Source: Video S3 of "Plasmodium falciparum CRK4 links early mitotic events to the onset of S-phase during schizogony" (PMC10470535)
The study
The authors examine how the nuclear cycle is regulated while the malaria parasite multiplies inside human red blood cells, a process in which rounds of DNA replication and nuclear division occur in a shared cytoplasm before new cells form. They use proximity proteomics, kinase depletion and live imaging.

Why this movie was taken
It follows an unperturbed reporter parasite, with no drug or kinase depletion, starting from a cell with one nucleus. Left panel: merged fluorescence, with nuclear mCherry (blue, marks nuclei), PfPCNA1::GFP (green, accumulates in nuclei that are replicating their DNA) and a live tubulin dye (magenta, microtubules; the caption says SPY555-tubulin, the main text SPY650-tubulin). Right panel: single-slice transmission image with the magenta signal overlaid. Fluorescence is an average-intensity z-projection from Airyscan confocal stacks, contrast adjusted. One frame every 10 min; the printed clock runs from 0 to 700 min. The caption gives a 5 µm scale bar, but none is visible in the first and last frames.

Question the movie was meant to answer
How do the microtubule structures and the DNA replication signal behave over time in each nucleus, and is there any relation in timing between them?

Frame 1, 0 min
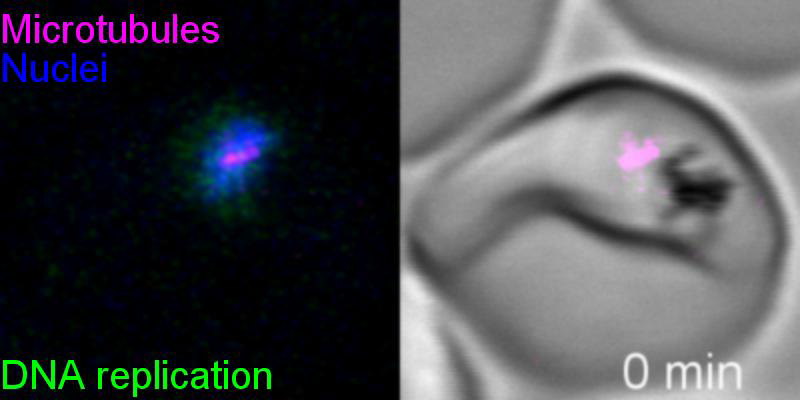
A malaria parasite at the late trophozoite or early schizont stage is growing inside a human red blood cell, which it feeds on. The haem left over from digested haemoglobin has crystallised into the dark haemozoin clump beside the nucleus. In schizogony, as known from other work, nuclei replicate and divide repeatedly in one shared cytoplasm, often out of step, before daughter cells bud. Mitosis is closed: microtubules grow inside the intact nuclear envelope from a centriolar plaque, forming first hemispindles and then a spindle that separates the chromosomes. PfPCNA1, the sliding clamp that holds polymerase on DNA, is drawn into a nucleus during S phase, so its accumulation reports replication there. The movie asks how each nucleus orders replication relative to microtubule remodelling.

At 0 min the parasite has a single nucleus, marked by mCherry, and already has a short microtubule bar lying across it. PfPCNA1 is faint and diffuse: it is only about two to three times brighter over the nucleus than just outside it and grades smoothly into the cytoplasm, so this nucleus is not detectably replicating. It is therefore probably either before its first S phase, with the bar being a hemispindle, as other work finds in mononucleated late trophozoites (PMC8473725), or just past it, with the bar being a compact spindle. One frame cannot separate these; whether PfPCNA1 enters the nucleus before it divides will.

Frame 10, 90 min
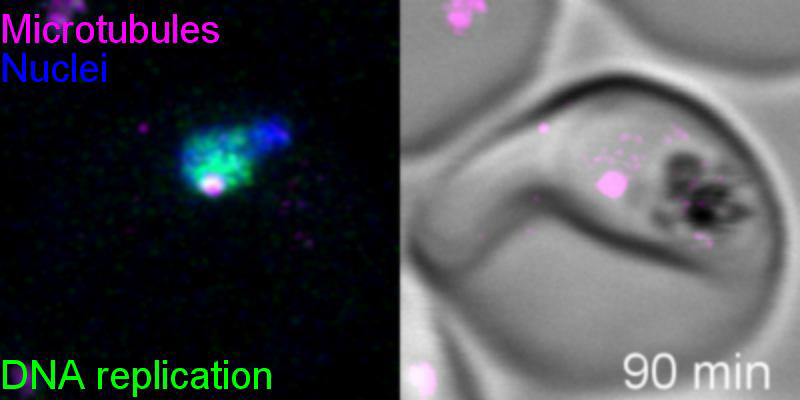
The parasite has entered S phase, and its nuclear microtubules have reorganised in the same step. Through 70 min the nucleus kept PfPCNA1 diffuse while its microtubules stayed extended, changing length and orientation between frames and reaching their longest at 70 min as a bar spanning the nucleus. This is expected of a dynamic hemispindle, although nuclear rotation may contribute. By 80 min PfPCNA1 has concentrated in the nucleus, and by 90 min it is about twice its earlier brightness there while the surrounding cytoplasm dims to about half. The clamp is therefore being drawn from the cytoplasm, probably loading onto replicating DNA.

Also by 80 min the long bar has given way to one compact focus at the nuclear edge, brighter by 90 min. This probably means the hemispindle has collapsed and short microtubules are gathering at the centriolar plaque as an early mitotic spindle, the order described in other live imaging (PMC8473725). The two changes fall within one 10 min interval, but this does not show that one causes the other.

No division preceded this, so the bar at 0 min was most likely a pre-S-phase hemispindle. The small mCherry-rich, PfPCNA1-poor lobe is possibly a nucleolar region rather than a second nucleus.

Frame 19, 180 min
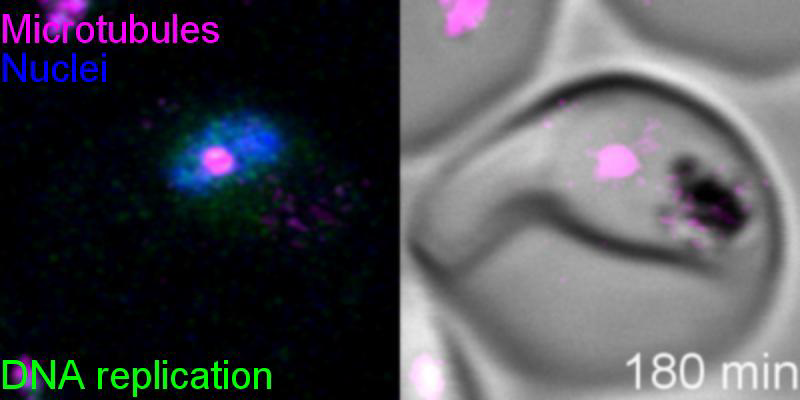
The nucleus completes its first S phase while its microtubules stay gathered in a compact, probably early mitotic spindle. PfPCNA1 fills most of the nucleus through 120 min. By 140 min it is concentrated in patches toward the nuclear edge, and these shrink and fade through 160 min. By 170 min it is faint and diffuse again, and the cytoplasm has regained the clamp it lost, so replication has fallen below detection after roughly 80 to 100 min. The edge patches are probably late-replicating DNA, possibly the heterochromatin known to lie at the nuclear periphery in this parasite (PMC2731224), though no marker here tests that.

The microtubule focus never re-extends during S phase, and by 180 min it is larger. It now overlies the middle of the nucleus, which may reflect nuclear rotation seen in projection. The mCherry signal forms one elongated body, so chromosomes have not visibly separated: replication ends before division, leaving a replicated nucleus with its spindle still unextended. This continuity also argues against the earlier lobe being a second nucleus.

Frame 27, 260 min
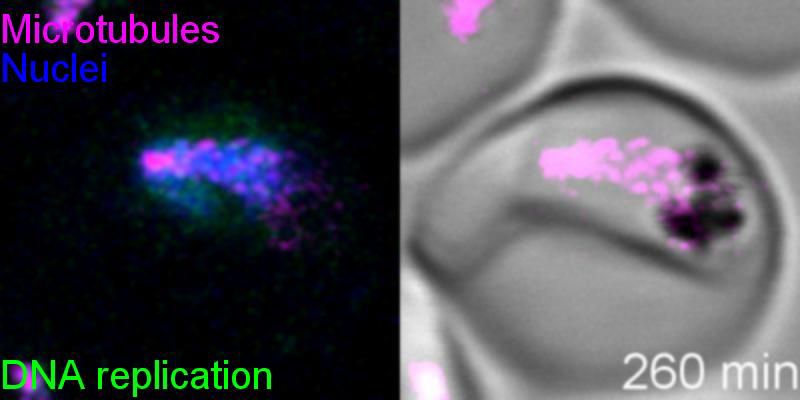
The nucleus has moved from a waiting spindle to spindle extension, probably anaphase, with replication still off. Its microtubules stay in one compact body through 210 min, then begin to lengthen at 220 min and spread across much of the nucleus by 230 min. At 240 to 250 min the array is brightest at its two opposite ends, probably the two spindle poles moving apart. By 260 min it is long and patchy, and only the pole away from the haemozoin is distinct, partly because dye signal around the haemozoin obscures the other. The nucleus stretches along the same axis, as expected if microtubules growing inside the closed envelope push the poles apart and draw it out. The mCherry signal has not split into two bodies, although a microtubule-free, mCherry-rich lobe again projects from the nucleus at 220 to 230 min.

PfPCNA1 stays faint and diffuse, so extension begins about 50 min after replication fell below detection. The parasite therefore replicates with a compact spindle and extends it only afterward. That order is compatible with a control linking the two, but does not prove one.

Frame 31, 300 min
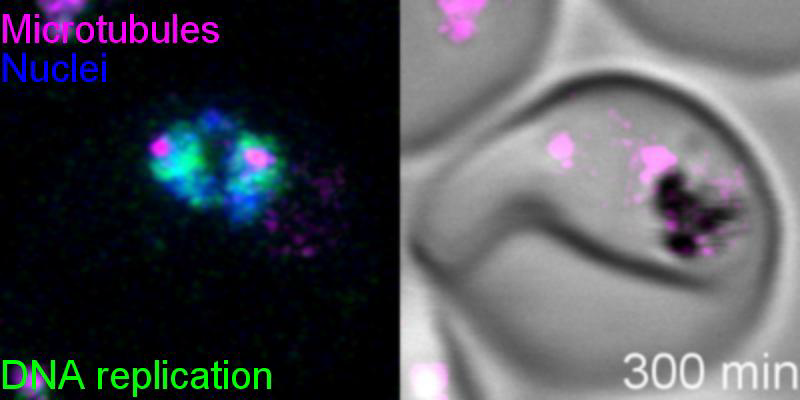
The parasite has separated its chromosomes into two sister nuclei and sent both straight into a second S phase. At 270 min the mCherry signal forms two masses, each with a bright microtubule focus at its outer side, supplying the second pole that was unclear at 260 min. By 280 min microtubules fan along the outer edges of both masses in a broken arc, probably hemispindles re-extending from each centriolar plaque, perhaps with remnants of the interpolar spindle.

By 290 min PfPCNA1 has concentrated in both sisters and the extended arrays have collapsed to small foci, which are compact and brighter by 300 min. This repeats the pairing seen at the first S phase, strengthening the link in timing, though 10 min sampling cannot order the two changes. The gap between division and replication is only about 20 min, and the sisters start within the same frame interval. A PfPCNA1-poor mCherry body remains between them, perhaps nucleolar or a residual bridge, so complete envelope fission is unproven.

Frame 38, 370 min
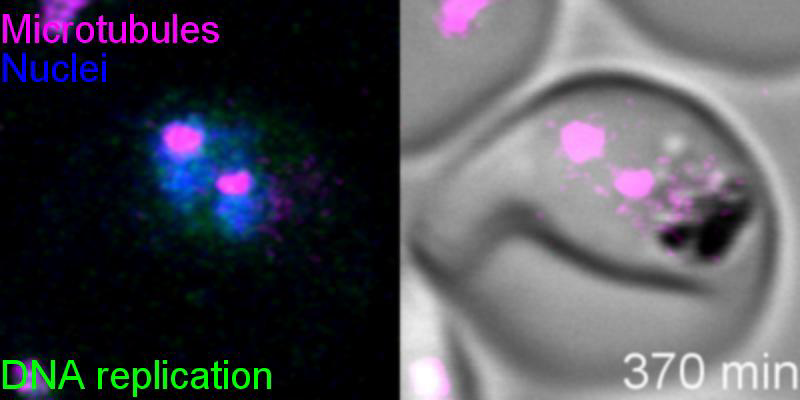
Both sister nuclei finish their second S phase nearly together, each holding a compact, probably early mitotic spindle that has not extended. PfPCNA1 fills both through 320 min, breaks into patches by 340 min, and shrinks to a few small spots by 350 min. Only a weak patch remains at 360 min, mainly in one sister, and by 370 min the clamp is faint and diffuse. Replication thus lasts about 60 to 90 min, perhaps slightly less than in the first round. The repeated late patches fit a reproducible order of replication, with late domains finishing last.

The microtubule foci enlarge while replication proceeds but never lengthen, so tubulin is probably accumulating at each centriolar plaque. Their shifting positions probably reflect nuclear movement. The region between the sisters that lacked the clamp at 300 min carries it at 310 and 320 min. It therefore probably contains DNA that replicates a little later, either a nucleolar region or a nuclear extension or bridge, though projection overlap is possible.

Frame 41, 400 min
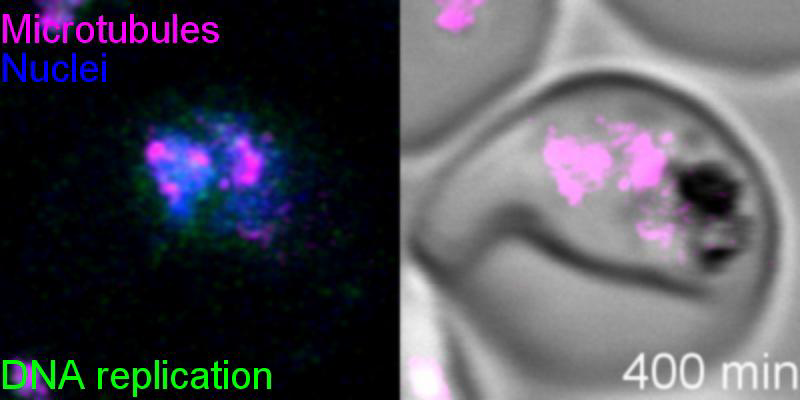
Both sister nuclei leave their compact-spindle state and begin remodelling their microtubules, probably entering anaphase of the second division, while replication stays off. Through 380 min each keeps one dense focus. By 390 min the array nearer the haemozoin-free side has lengthened slightly, and by 400 min it has resolved into three foci spread along the edges of its nucleus. The other sister's focus has become a long, patchy array over the same final interval. Two of the three foci may be spindle poles and the third a patch of microtubules between them, but projection cannot settle this.

PfPCNA1 remains faint and diffuse, so extension again follows replication, this time by about 20 to 30 min rather than 50. The sisters change within about 10 min of each other, still nearly in step, as expected if they started S phase together or share a cytoplasmic cue. The mCherry signal spreads in the haemozoin-side nucleus but has not clearly resolved into four masses, so chromosome separation is not yet shown.

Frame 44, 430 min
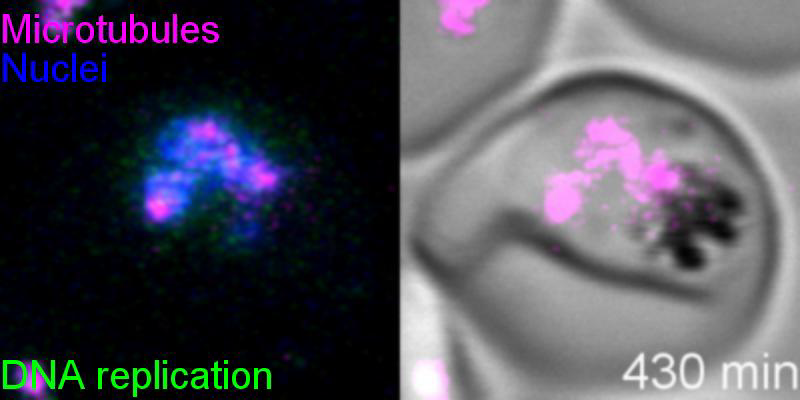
The parasite is carrying its second nuclear division through anaphase, and the sister nucleus on the haemozoin-free side has probably separated its chromosomes first. At 410 min both nuclei hold patchy arrays with bright foci facing each other. By 420 min the haemozoin-free nucleus has a long array running through its mCherry mass, and its sister has a shorter, thicker bar. By 430 min the mCherry signal forms an arc with a distinct outer mass carrying one dense focus, while patchy microtubules spread along the middle of the arc toward a second focus beside the haemozoin. The outer mass is probably a new daughter nucleus with its own spindle pole. The haemozoin-side products remain unresolved in projection, so four nuclei are not yet shown.

PfPCNA1 stays faint and diffuse, so replication remains off while spindles extend, as in the first division. The outer daughter's compact focus may mark microtubule collapse ahead of its next S phase, which clamp accumulation there would support.

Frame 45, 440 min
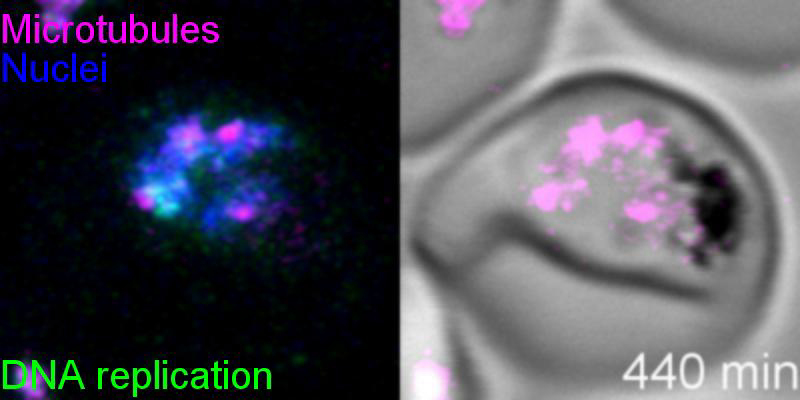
The parasite has probably completed its second round of chromosome separation, and one daughter nucleus has entered its third S phase ahead of the others. PfPCNA1 now concentrates in the outer daughter, beside its compact microtubule focus. That focus was already compact at 430 min, before the clamp visibly gathered, so in this nucleus microtubule compaction may slightly precede detectable replication, unless the focus was simply a pole left from division.

The mCherry signal now spreads into an arc plus a fainter mass beside the haemozoin, and four microtubule accumulations accompany it, supporting four nuclei although their boundaries still overlap. The outer daughter's neighbour, probably its sister, keeps a broader, patchier array and little PfPCNA1, consistent with a hemispindle before S phase. The two haemozoin-side nuclei have dense foci but no clear clamp accumulation, so a compact focus alone does not indicate replication.

The first sisters started S phase in the same frame interval; these nuclei have not, despite sharing cytoplasm. Differences between the nuclei or competition for a limited replication resource could each stagger them. In other parasites of this species, lineage tracking ruled out fully independent nuclear cycles and was explained by such competition (PMC13408688).

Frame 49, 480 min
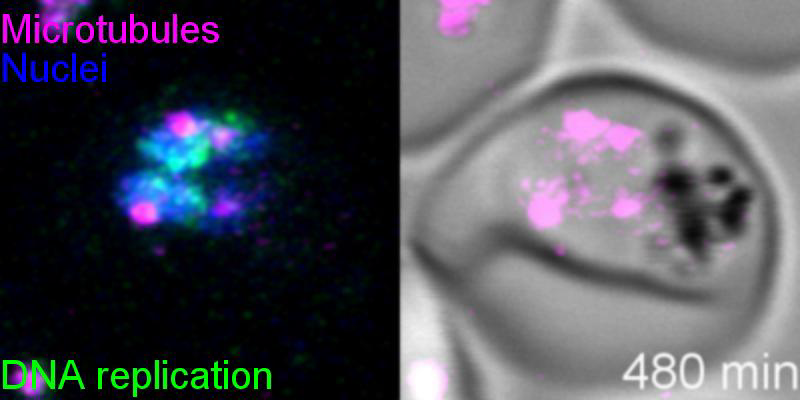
The parasite now runs its nuclei on separate schedules: two replicate while the two on the haemozoin side have yet to show clear S phase. By 450 min PfPCNA1 has concentrated in the outer daughter's neighbour as well, about 10 min after the outer daughter itself. The neighbour's broad microtubule array shrinks toward a compact focus over 450 to 460 min, repeating the earlier pairing. Both nuclei stay filled with clamp through 470 min, then become dimmer and patchier by 480 min, so they are probably moving into late S phase as their foci enlarge.

The haemozoin-side nuclei lose PfPCNA1 as the other two load it, falling to roughly a third of their 440 min level by 460 min, while the cytoplasm dims too. This fits one shared clamp pool being drawn into the replicating pair. Their microtubules spread into patchy, extended arrays around 450 to 470 min, most clearly in the nucleus farther from the replicating neighbour. Their dense foci at 440 min were therefore probably poles left from division, followed by hemispindles. By 480 min that nucleus has regained a compact focus, and a small clamp spot lies beside the other, possibly early S phase.

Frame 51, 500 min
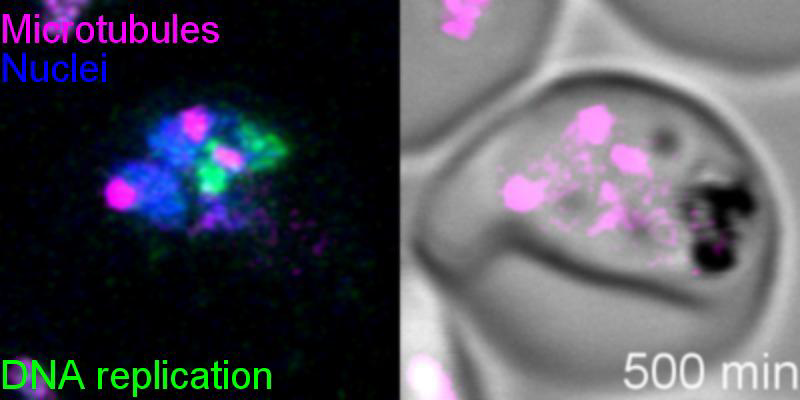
The parasite now hands replication from one pair of nuclei to the next. The two haemozoin-free-side nuclei leave S phase: PfPCNA1 drops to small residual patches by 490 min and no longer accumulates in them by 500 min, while each keeps a dense, unextended microtubule focus, as after the earlier rounds. Their third S phase lasted only about 40 to 60 min, shorter than the first two, though nuclear overlap blurs its limits.

Meanwhile the haemozoin-side nucleus with the clamp spot at 480 min enters S phase. PfPCNA1 fills much of it by 490 min and is stronger by 500 min, in lobes around a focus that stays compact and enlarges.

Its neighbour still lacks the clamp, and its microtubules lengthen into a bar, then a branched, patchy array, most likely a dynamic hemispindle; its compact focus at 480 min was therefore transient rather than a lasting collapse. Nuclei sharing this cytoplasm are in three different states. One nucleus loading the clamp as two others release it is what sequential use of a limited replication resource would produce, the mechanism proposed from lineage tracking in other parasites (PMC13408688), although nucleus-specific control is not excluded.

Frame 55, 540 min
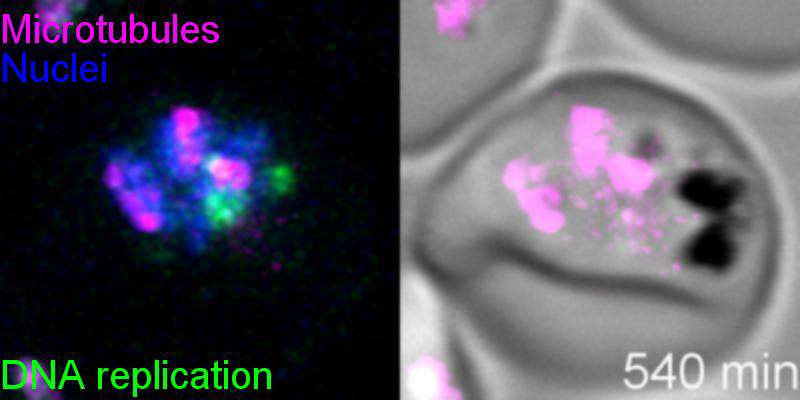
The parasite now has its four nuclei spread across successive stages of the cycle. The outer daughter, first into the third S phase, is also first to extend its spindle: its single focus gives two foci by 520 min, a patchy array filling the nucleus by 530 min and a long array with a focus at each end by 540 min, so it is probably well into anaphase or just past it. Its neighbour follows, loosening at 530 min and forming a bar by 540 min. PfPCNA1 stays low in both, so extension again follows replication, by roughly 20 to 40 min.

On the haemozoin side, the nucleus replicating at 500 min has largely lost the clamp by 520 min but keeps a compact, enlarging focus. Clamp patches beside that focus at 530 and 540 min may be its last replication or belong to its neighbour. The lagging nucleus condenses its branched array to a focus at 510 min, then gathers PfPCNA1 by 520 to 530 min; by 540 min the clamp is patchy, probably late S phase. Its microtubule signal is faint at 520 min, so the focus may not persist. Every nucleus has now entered a third S phase, in staggered order, and one is still in it.

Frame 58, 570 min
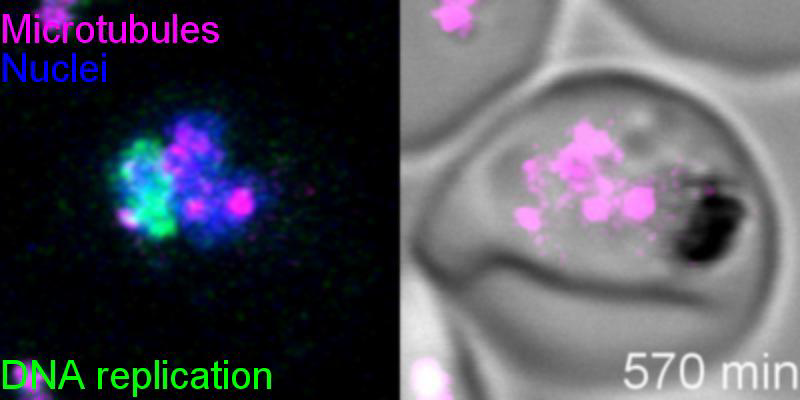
The outer daughter has finished separating its chromosomes, and both products have gone straight into a fourth S phase. Its long array breaks up by 550 min, leaving a compact focus in one product and a weak, patchy one in the other, and two compact foci lie at opposite ends by 560 min. PfPCNA1 already gathers in both halves at 550 min, most strongly in the product whose microtubules are still patchy, and fills them by 560 to 570 min. In that product the clamp therefore loads before a lasting compact focus is seen, so compaction does not always come first. These sisters start together, unlike those of the previous division, so a shared origin sometimes but not always keeps nuclei in step. Their mCherry masses still touch, so fission is unproven.

The outer daughter's neighbour stays clamp-free, its microtubules spreading from a bar into patchy arrays, probably in or just after anaphase. On the haemozoin side, residual clamp spots at 550 min are essentially gone by 560 min, ending the laggard's S phase. Two separate foci there, probably one per nucleus, remain compact, consistent with replicated nuclei awaiting extension. Replication thus restarts in one lineage before the others have visibly divided.

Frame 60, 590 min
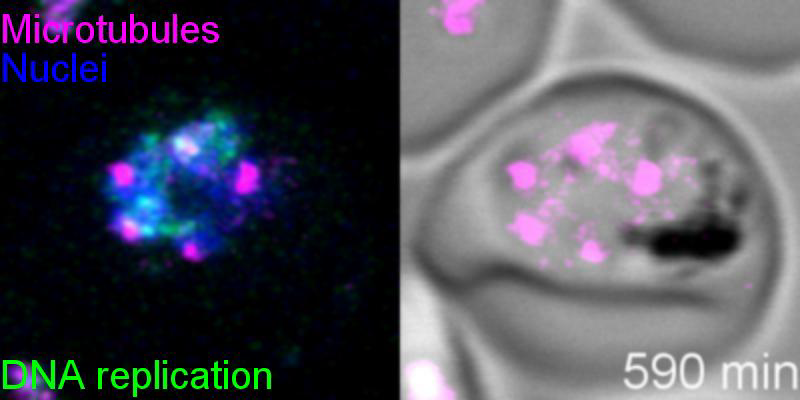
The outer daughter's neighbour has probably finished separating its chromosomes and is starting its fourth S phase as the outer daughter's products leave theirs. The neighbour's patchy microtubules resolve into two foci by 580 min, with PfPCNA1 gathering around one. By 590 min the clamp spans more of this mCherry region, but the foci overlap in projection, so whether both products replicate is unclear. Microtubule compaction and replication onset again fall within about 10 to 20 min.

In the outer daughter's products, PfPCNA1 breaks into patches and dims, earlier in the one nearer the neighbour, suggesting late S phase after only 30 to 40 min. Their microtubule foci stay compact and become denser.

The two haemozoin-side nuclei keep compact foci without clear clamp, though a thin PfPCNA1 strip from the outer pair reaches toward one at 590 min. If I have assigned them correctly, the first of them to replicate has waited 40 to 70 min without extending its spindle, depending on which late clamp patches were its own. That may exceed the roughly 20 to 50 min seen so far, but the nuclei shift and overlap too much to be sure. The wait already varied between the first two divisions, so finishing S phase probably does not set a fixed countdown to extension.

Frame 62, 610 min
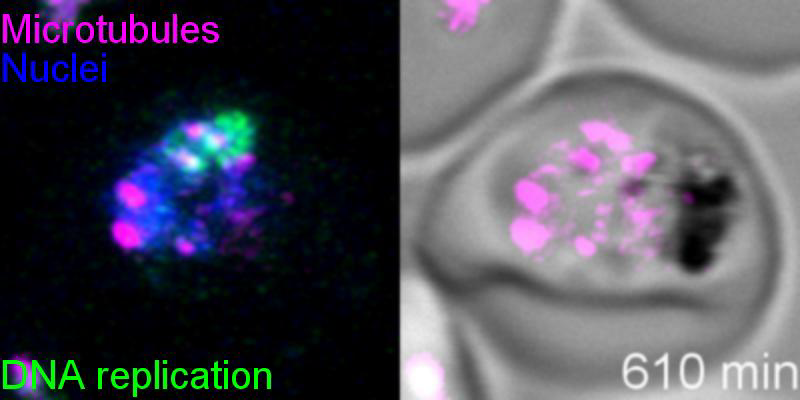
The outer daughter's products have finished their fourth S phase while the neighbour's products replicate strongly. In the outer pair, PfPCNA1 is only weak and diffuse by 600 min and undetectable by 610 min, so S phase lasted roughly 50 min. Both keep dense, enlarged microtubule foci, the same replicated but unextended state seen after earlier rounds.

In the neighbour's territory, PfPCNA1 becomes intense in one lobe by 600 min and by 610 min also brightens around foci in the adjoining mCherry region. This favours replication in both products, perhaps slightly staggered, though their boundaries overlap.

On the haemozoin side, one nucleus probably leaves its waiting state. Its dense focus at 590 min is smaller at 600 min, with another focus nearby, and by 610 min patchy microtubules spread alongside the haemozoin. This is probably spindle extension, without detectable PfPCNA1, but the nearby focus could belong to the neighbour. The other haemozoin-side nucleus still has a compact focus, so these two nuclei also appear out of step.

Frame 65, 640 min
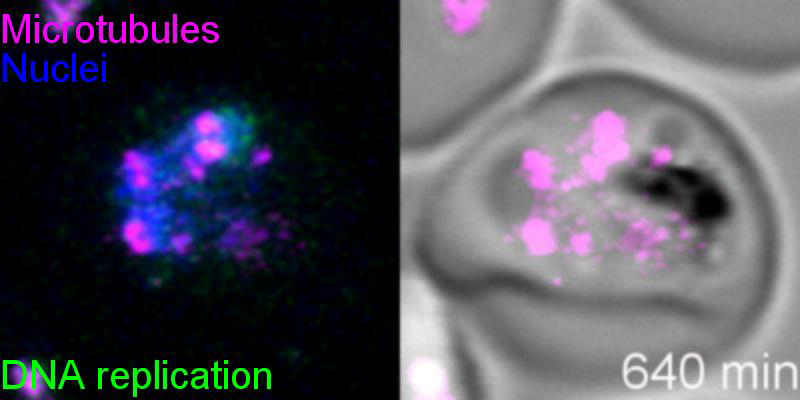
The neighbour's products are finishing their fourth S phase just as the outer daughter's products begin remodelling their spindles. In the neighbour's territory, PfPCNA1 stays strong at 620 min, retreats to edge patches by 630 min and is only dim and diffuse by 640 min, roughly 50 to 60 min after it first gathered. Two microtubule foci there enlarge as the clamp fades, again suggesting tubulin accumulation during replication. A third, patchier focus beside them could belong to a haemozoin-side nucleus, so which nuclei replicated remains uncertain.

The outer pair keep dense single foci through 630 min. By 640 min each has resolved into two adjoining foci, probably early pole separation, about 30 to 40 min after S phase and still in step. A dimmer gap now separates their mCherry masses, strengthening the case for distinct nuclei.

On the haemozoin side, the remaining compact focus disperses by 620 min, reappears as a bar at 630 min and then weakens. Another small focus persists at the edge of the neighbour's territory facing the haemozoin, and diffuse microtubule signal lies between, all without detectable PfPCNA1. The lineage may therefore have divided, but mCherry is too faint there to tell division from a hemispindle.

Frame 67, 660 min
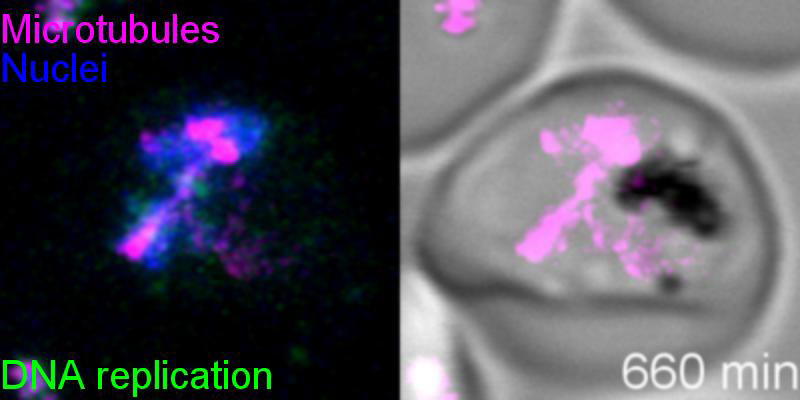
The outer daughter's product farther from the neighbour's territory is now probably in anaphase. Its dense microtubules loosen into a broader, patchy cluster by 650 min, then form a long bar by 660 min, with mCherry drawn out along the same axis. This fits spindle extension about 50 min after its S phase. The bar reaches toward other nuclei, so overlapping or paired arrays could contribute.

Its sister shows two weak foci at 650 min but only one small focus on a spread mCherry mass by 660 min. The pair may therefore be falling out of step, although the nuclei have shifted and I cannot identify them with certainty.

The neighbour's products have lost PfPCNA1 accumulation by 650 min, when no nucleus in the cell accumulates it, while their two large foci stay dense and unextended: the replicated, waiting state again. Faint clamp patches beside the bar at 660 min, absent at 650 min, may be the first loading of another S phase but are too weak to call. The haemozoin-side microtubules remain diffuse after a transient focus, so that lineage stays unresolved.

